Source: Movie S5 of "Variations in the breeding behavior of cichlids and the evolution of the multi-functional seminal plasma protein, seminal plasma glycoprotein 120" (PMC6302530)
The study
The authors compare cichlid fishes that fertilize their eggs in different ways, and test what the seminal plasma protein SPP120 and its separate domains do to sperm, using recombinant proteins made in E. coli.

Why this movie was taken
It is one of a set in which a recombinant protein or control buffer is added to sperm under the microscope. Here it is full-length SPP120 (FullSPP). In this assay, Oreochromis mossambicus (Mozambique tilapia) sperm are suspended in 30 µl of activation solution containing calcium on an albumin-coated slide, then 3 µl of protein is added (final 10 µg/ml). The on-screen text says the addition is at 2 s of the movie. There is one panel and no stain or fluorescent marker is described; the small dots are sperm. The methods mention dark-field illumination, but the background here is grey. No clock or scale bar is shown.

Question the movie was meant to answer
How do sperm behave before and after full-length SPP120 is added, and does anything change over time?

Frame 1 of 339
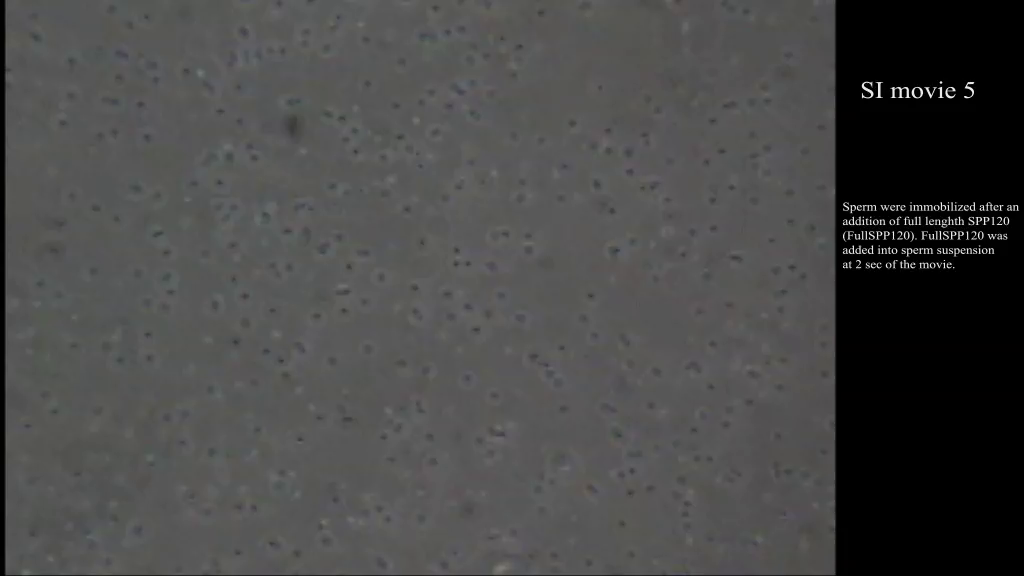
These are Mozambique tilapia sperm, each a small head carrying the nucleus, a short midpiece with mitochondria, and one flagellum. In fish sperm generally, the cells stay quiescent in seminal plasma and begin swimming when the surrounding medium changes. In this species, other work ties activation to osmotic change and calcium signalling at the flagellum, where dynein motors burn ATP to bend the axoneme. The calcium-containing activation solution should therefore have switched swimming on, while also diluting the male's own seminal plasma.

The experiment puts back one seminal plasma component, full-length SPP120, to ask whether it alone can stop activated sperm. In a mouthbrooder, a protein that holds sperm still or together could plausibly limit their dispersal and save their energy until they are near the eggs.

By the caption's timing, this is before the protein is added. The sperm are spread across the field mostly as separate heads, with some close pairs and loose groups but no large clumps, so the suspension starts largely unaggregated. Some heads look elongated, which could reflect swimming during the exposure, head orientation or two neighbouring cells. Flagella are not resolved, so motility will have to be judged from head displacement; this single frame cannot show it.

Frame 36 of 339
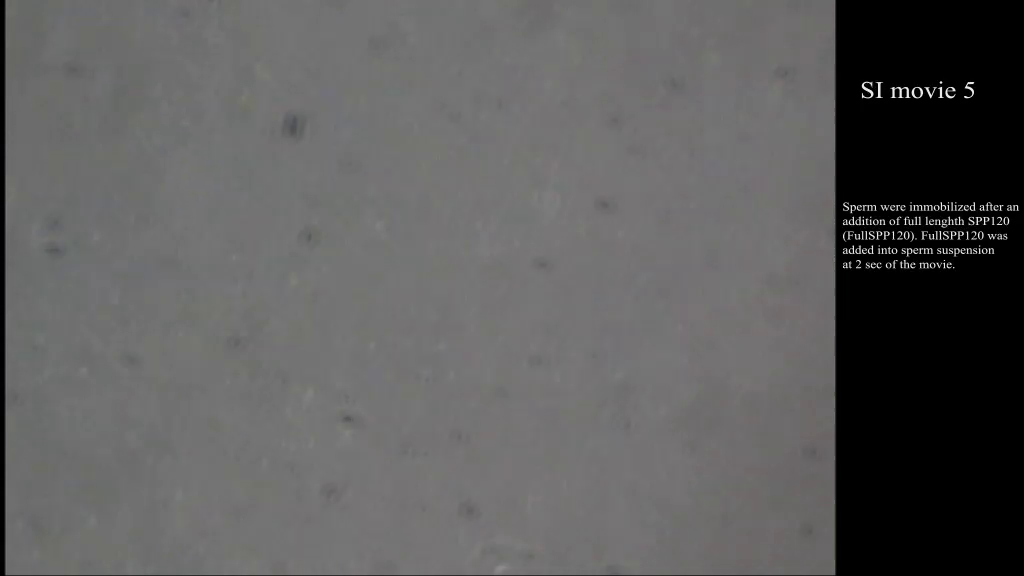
Before the addition, the sperm are a mixture of swimming and non-swimming cells. About two-fifths of the heads that can be followed travel independently, in unrelated directions, at roughly 20 head widths per second (assuming 30 frames per second), as expected if each flagellum is driving its own cell. Just over half barely move. The activation solution has therefore probably switched on dynein-driven beating in only part of the visible population, or some cells have already stopped or stuck to the slide. No clumps build up during this time.

From about 1.0 s even the heads that were holding their places are displaced from one frame to the next, so the liquid has probably been stirred by the drop or the pipette, earlier than the stated 2 s. The sperm then fade and disappear from view together as the background brightens, probably because the liquid, light and focus are disturbed. Such an abrupt loss across the whole field is not evidence of immobilization, lysis or clumping. The blurred dark spots that remain lie in the same places in the companion movies of other samples, so they are marks in the optics, not stopped sperm. Any effect of SPP120 cannot be judged until heads are visible again.

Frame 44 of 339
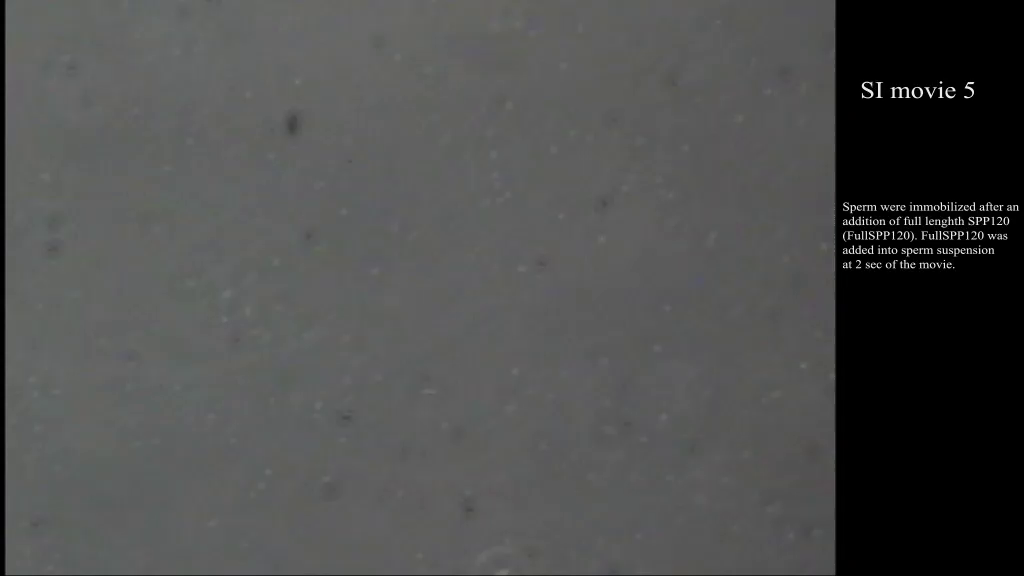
The sperm are still present and mostly separate when the disturbance briefly lets up, so the earlier loss of heads was optical, not lysis. They stay hidden while the field is bright, then reappear together as small heads when the background darkens. No large clumps are seen, only pairs and loose groups like those before. This is still before the stated 2 s if the movie runs at 30 frames per second, and the liquid is still unsettled, so the view says little about whether SPP120 gathers the cells.

Whether they have stopped swimming is also open. A few heads are drawn out into short streaks, which could mean continued swimming or a current in the stirred liquid, and one clear frame cannot separate these.

SPP120 is known from other work to carry von Willebrand factor type D and zona pellucida-type domains, both found in proteins that bind or polymerize. It could be attaching to the sperm surface if it is already present, but that binding is not visible here. The next test is whether individual heads hold their positions.

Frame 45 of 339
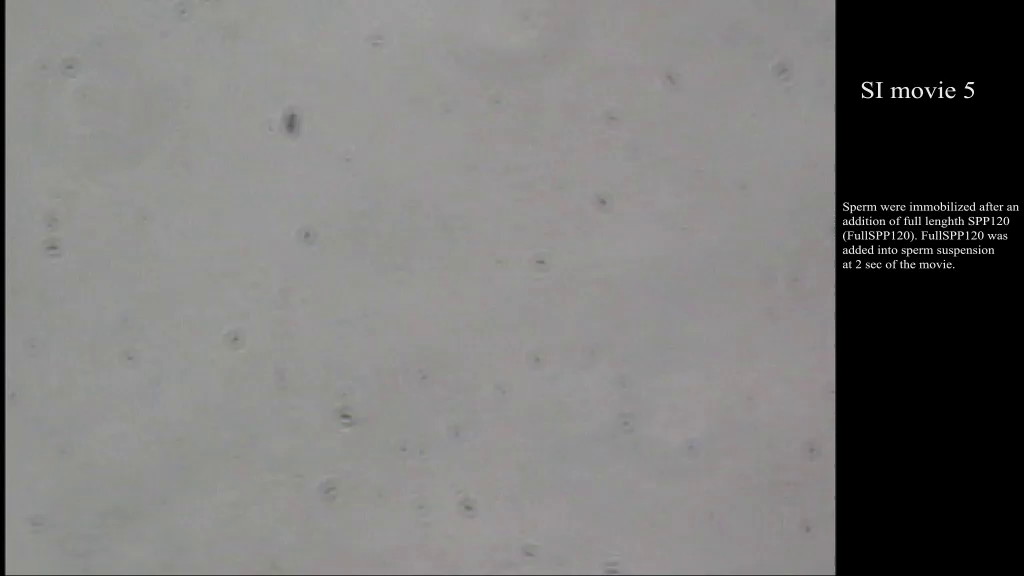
The sperm have not visibly responded to SPP120 in this step. Their heads vanish together within one frame as the background brightens again, far too fast and uniform for a population to lyse, clump or swim away. The liquid surface or illumination is probably still disturbed by the drop or pipette, hiding the cells. The ringed dark specks hold the same places as before and are marks in the optics, not immobilized sperm.

Underneath, if the protein is already in, SPP120 is probably still spreading by flow and diffusion, so cells may be meeting different concentrations. Whether flagella keep beating cannot be judged until the heads stay visible over several frames.

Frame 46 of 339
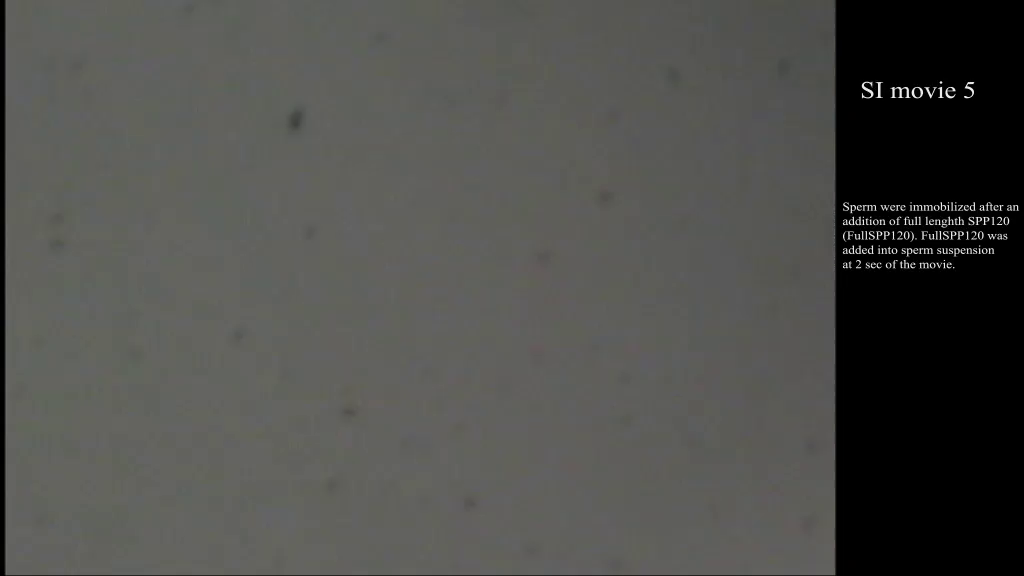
The sperm show no readable response to SPP120 in this step, because no heads can be distinguished even though the field has darkened. Earlier I linked the heads' return to a darker background, but darkness alone clearly does not bring them back; the drop has probably also disturbed the liquid surface or the focus. The remaining specks are the same marks in the optics, shifted slightly together as the light changes, so they say nothing about whether sperm are swimming or stopped.

Out of view, the cells are probably being stirred by the disturbed liquid. If SPP120 is already mixing in, any binding to their surfaces, or slowing of their flagella, could begin in this period, so the movie may miss the onset of immobilization and show only its outcome once the heads return.

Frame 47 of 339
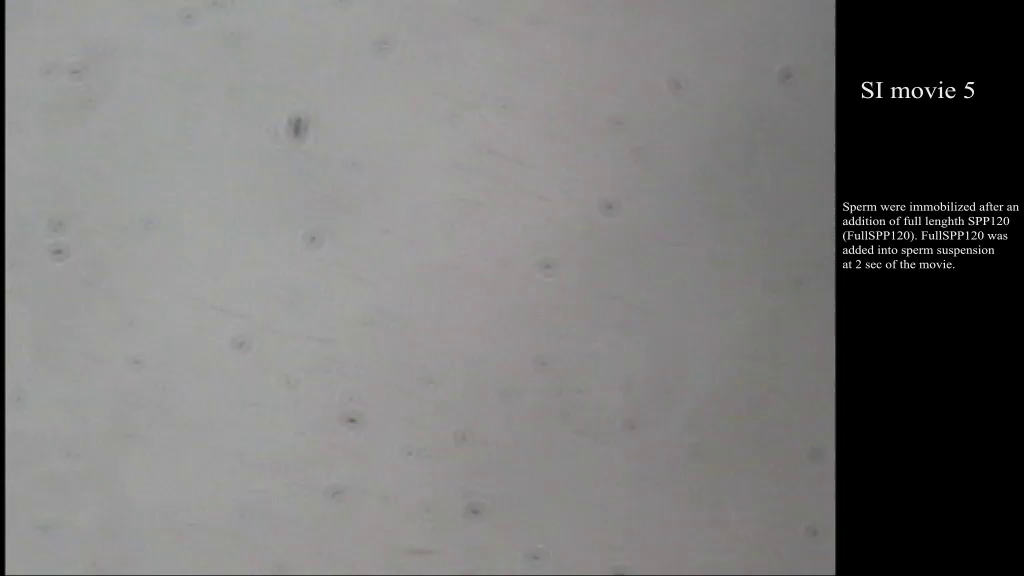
The sperm are probably being swept along by liquid stirred up by the drop, so swimming still cannot be judged. No discrete heads are visible, but a few faint, thin streaks now cross the field, most running in roughly the same direction. Self-propelled cells would head in many directions, so if these streaks are smeared heads, a shared current is the better explanation; scratches or drifting debris remain possible. This makes flow a likelier source of the streaked heads glimpsed three frames ago, though it does not rule out swimming there.

Such a current would carry SPP120 among the cells much faster than diffusion, which is slow for a protein this large. Contact with sperm surfaces could therefore begin within this disturbed period, but nothing here shows binding, clumping or stopped flagella. The ringed specks have again shifted slightly together and are marks in the optics, not immobilized sperm.

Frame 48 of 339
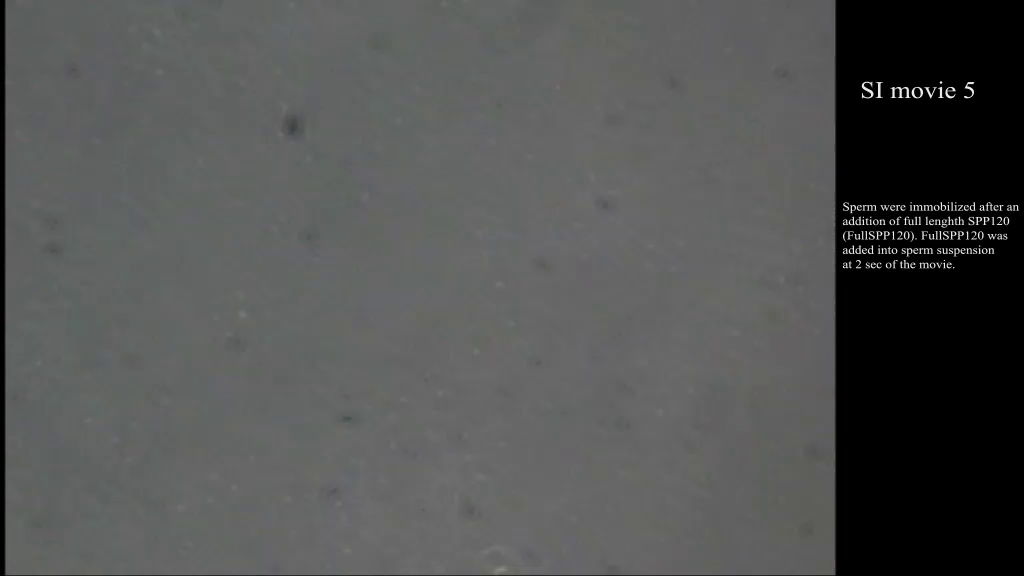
The sperm are probably coming back into view as scattered, separate cells, so the disturbance has not visibly destroyed them or gathered them into large clumps. Many small, faint points now dot the field where only thin streaks were visible one frame ago. Most look compact rather than drawn out along a shared direction, which suggests the current has slowed here or that these cells are less smeared by it. It does not show that their flagella have stopped, because a swimming head can also look like a dot in one frame.

The bright, curved object at the edge of the field has been there since the first frame, before any protein, so it is not evidence of SPP120-driven aggregation.

If the protein is already in, mixing could be bringing SPP120 to some sperm surfaces, but binding is not visible. Immobilization would show as heads holding position, apart from any common drift, over the coming frames.

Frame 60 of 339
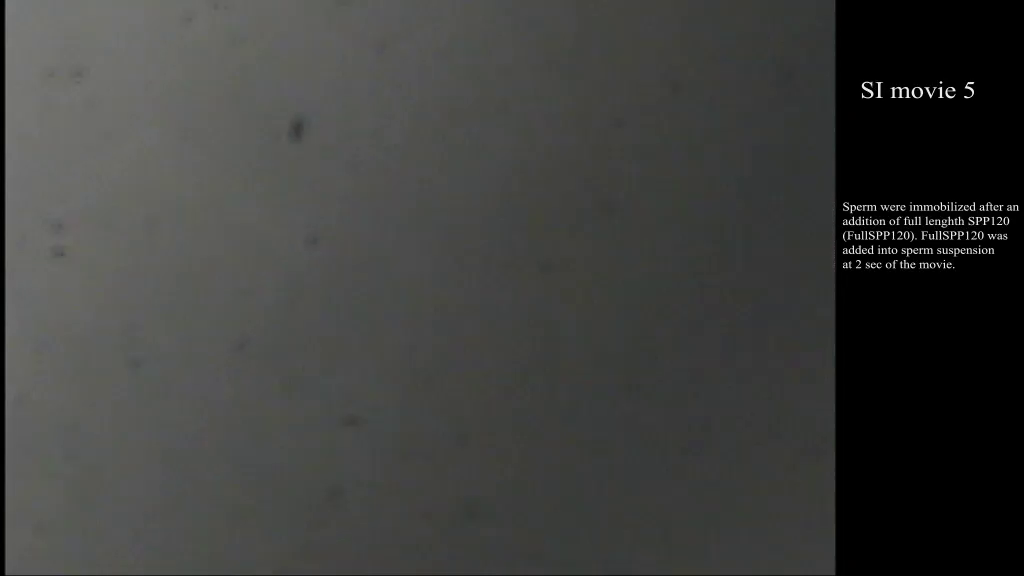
The sperm came back only briefly, as many separate heads without large clumps, then faded across the field and were lost before the view darkened. While they were visible, about seven in ten of the heads that could be followed for a few frames moved quickly and in unrelated directions. A current would carry neighbours the same way, so many of these cells were probably still swimming, although small eddies could add to their movement and only a minority could be followed. The compact heads are therefore not a sign of stopped flagella.

The lopsided darkening is probably a pipette or hand shading the light, or the drop's surface bending it, rather than a cell response. This weakens my earlier assumption that the protein was already in: with no clock, the disturbance since the heads first vanished may include the pipette's approach, and at 30 frames per second the stated 2 s would fall about here. SPP120 may thus only now be reaching the sperm, so their recent lack of clumping or arrest cannot be counted against its activity.

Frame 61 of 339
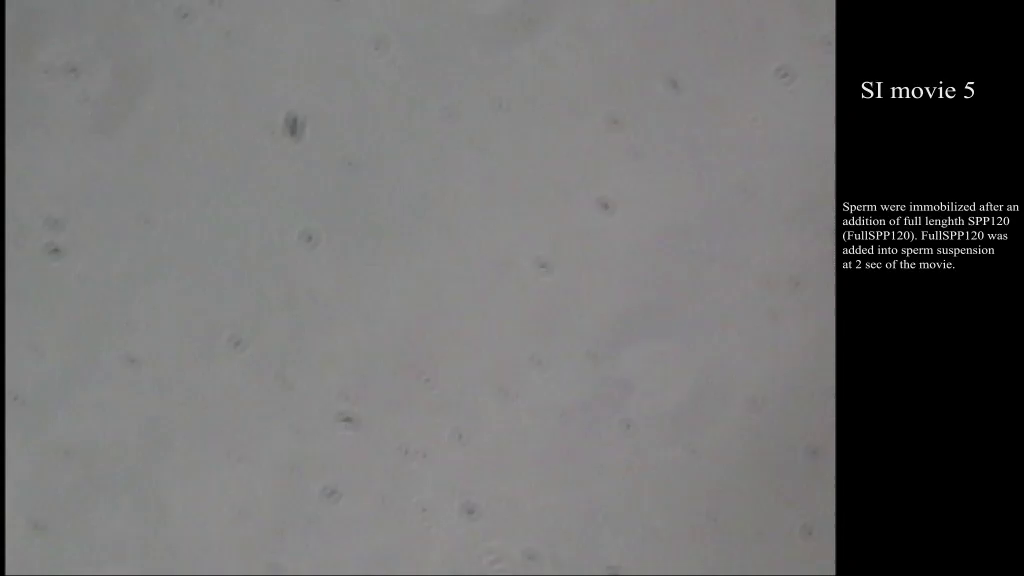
The sperm show no readable response to SPP120 in this step, because their heads remain hidden as the lopsided shade lifts and the whole field brightens within one frame. So fast a change supports a passing shadow or a moving liquid surface over any change in the cells. Only the ringed specks sharpen. They keep their arrangement and shift very slightly together, as debris or marks in the optics would, so they are neither arrested sperm nor new clumps.

If the movie runs at 30 frames per second, this step lasts about 33 milliseconds. Activated fish sperm generally beat their flagella tens of times per second, so a cell might complete only one or two beats, and diffusion would carry a large protein only a few micrometres. Stirring by the drop is therefore probably what brings SPP120 to most cells. Binding and any slowing of the flagella may be starting, but neither is visible.

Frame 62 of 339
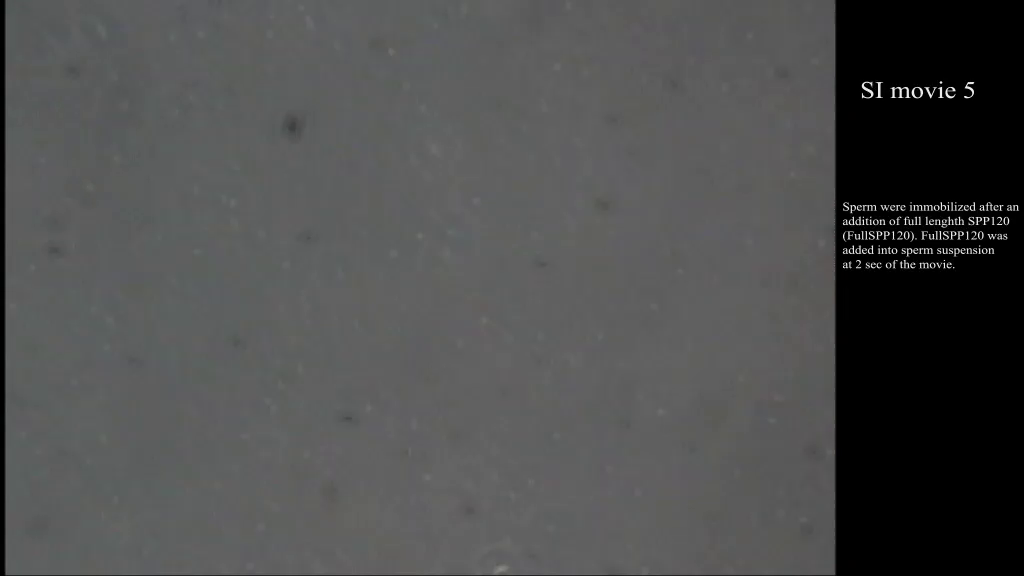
The sperm are still there as scattered, separate cells at about the time the protein is said to go in: many faint heads reappear across the field as the background darkens, again within one frame. The cells cannot have dispersed and returned that fast, so their absence was optical, and no large clumps are visible among them. Some heads are compact and others drawn out into short dashes, several near one edge sharing a similar tilt. Leftover flow probably contributes to those dashes, though swimming could too, and one faint view cannot show whether flagella have slowed.

If SPP120 has just entered, it is probably reaching cells unevenly, so some sperm may be exposed before others. Any arrest would first need the protein to contact the cell and then affect flagellar beating, and neither step is visible. The bright object at the field's edge is the one present since the first frame, not newly aggregated sperm.

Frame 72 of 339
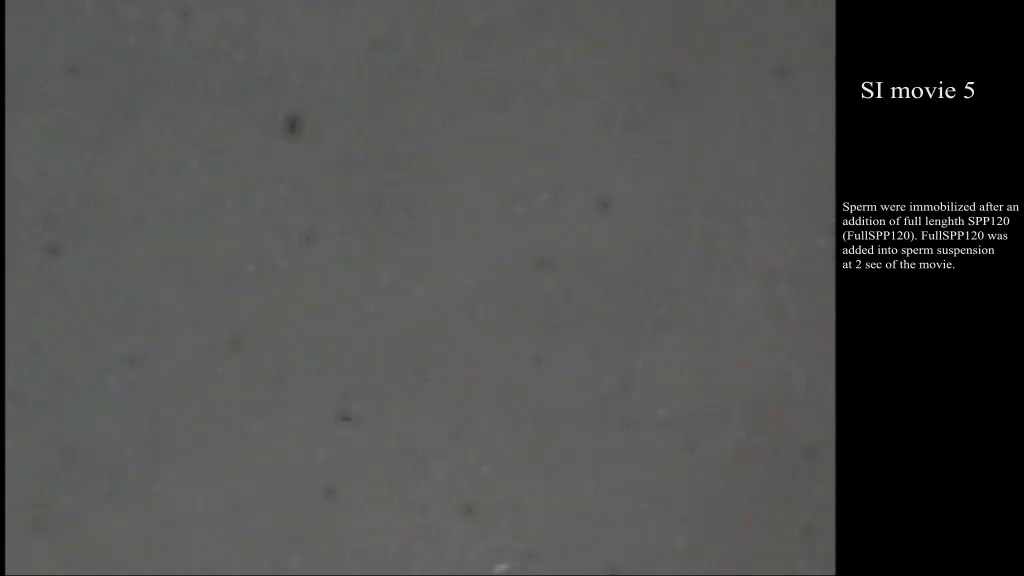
The sperm stay dispersed as separate cells, with no sign yet that SPP120 has gathered them into large clumps. Their heads sharpen across the field for several frames, then fade until only a few faint points remain. So uniform a fade is probably a loss of focus or contrast, perhaps as added liquid raises or stirs the sperm layer. Nothing here suggests that the cells were lysed.

While in view, about two-thirds of the heads that can be followed over several frames move quickly, in unrelated directions, and few stay near the same place. Many are therefore probably still swimming, which argues against uniform arrest so soon, although small eddies could contribute and most heads could not be followed.

At an assumed 30 frames per second, this is only about a third of a second around the stated addition. SPP120 is probably still mixing unevenly, so some cells may be exposed and others not, but neither binding nor slowed flagella can be seen.

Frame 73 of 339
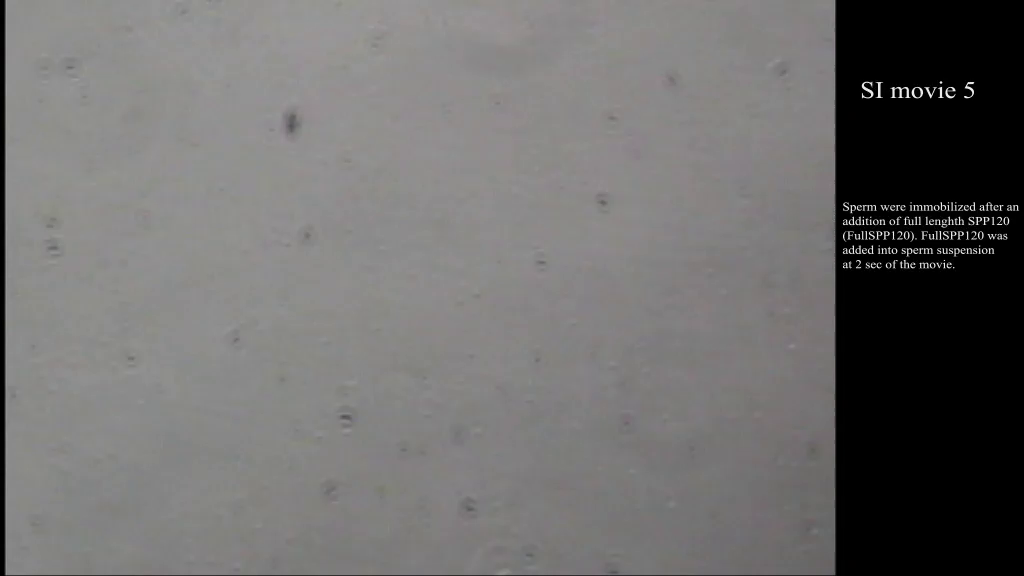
The sperm show no readable response to SPP120 in this step. The whole field brightens within one frame and leaves only a few faint points that may be heads, too few to tell whether cells are swimming, drifting or stopped. Arrest, clumping or lysis would not brighten the background, so light is probably being redirected by the moving liquid surface or the pipette. Small heads seen by scattered light would then lose contrast, so my last note may have leaned too heavily on the sperm layer leaving focus.

The ringed specks sharpen in their old places, as marks in the optics would. The bright object at the edge fades to a small patch within a ringed outline as the light changes.

The disturbance now appears to outlast the stated addition, if playback is 30 frames per second. SPP120 is probably still being stirred among the cells, and any binding or flagellar slowing would go unseen.

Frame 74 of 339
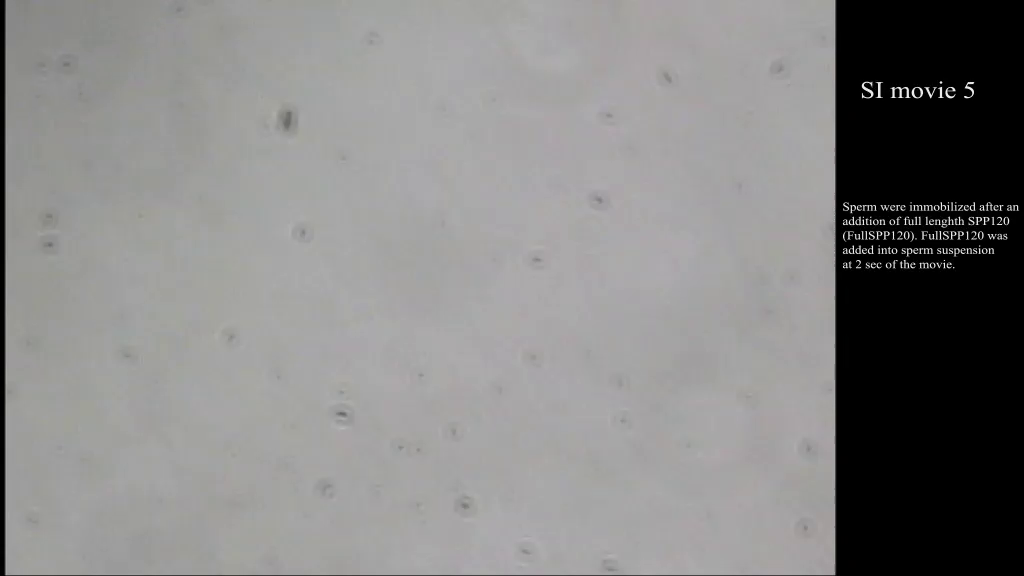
The sperm show no readable response to SPP120 in this step, because the few faint points that might have been heads are lost as the field brightens further. A single frame is too short for cells to lyse, clump or swim out of view across the whole field, so they are almost certainly still there but without contrast. The ringed specks sharpen and shift very slightly together in an unchanged arrangement, which fits light reaching marks in the optics from a new angle, and they are not arrested sperm.

This blind period limits what the movie can say about speed. If SPP120 acts by contact with the sperm surface, cells that the incoming liquid reaches first could already be slowing while others still swim, but that is a guess. When heads return, a mixture of moving and still cells would fit uneven exposure, and uniform stillness would suggest arrest was completed out of sight.

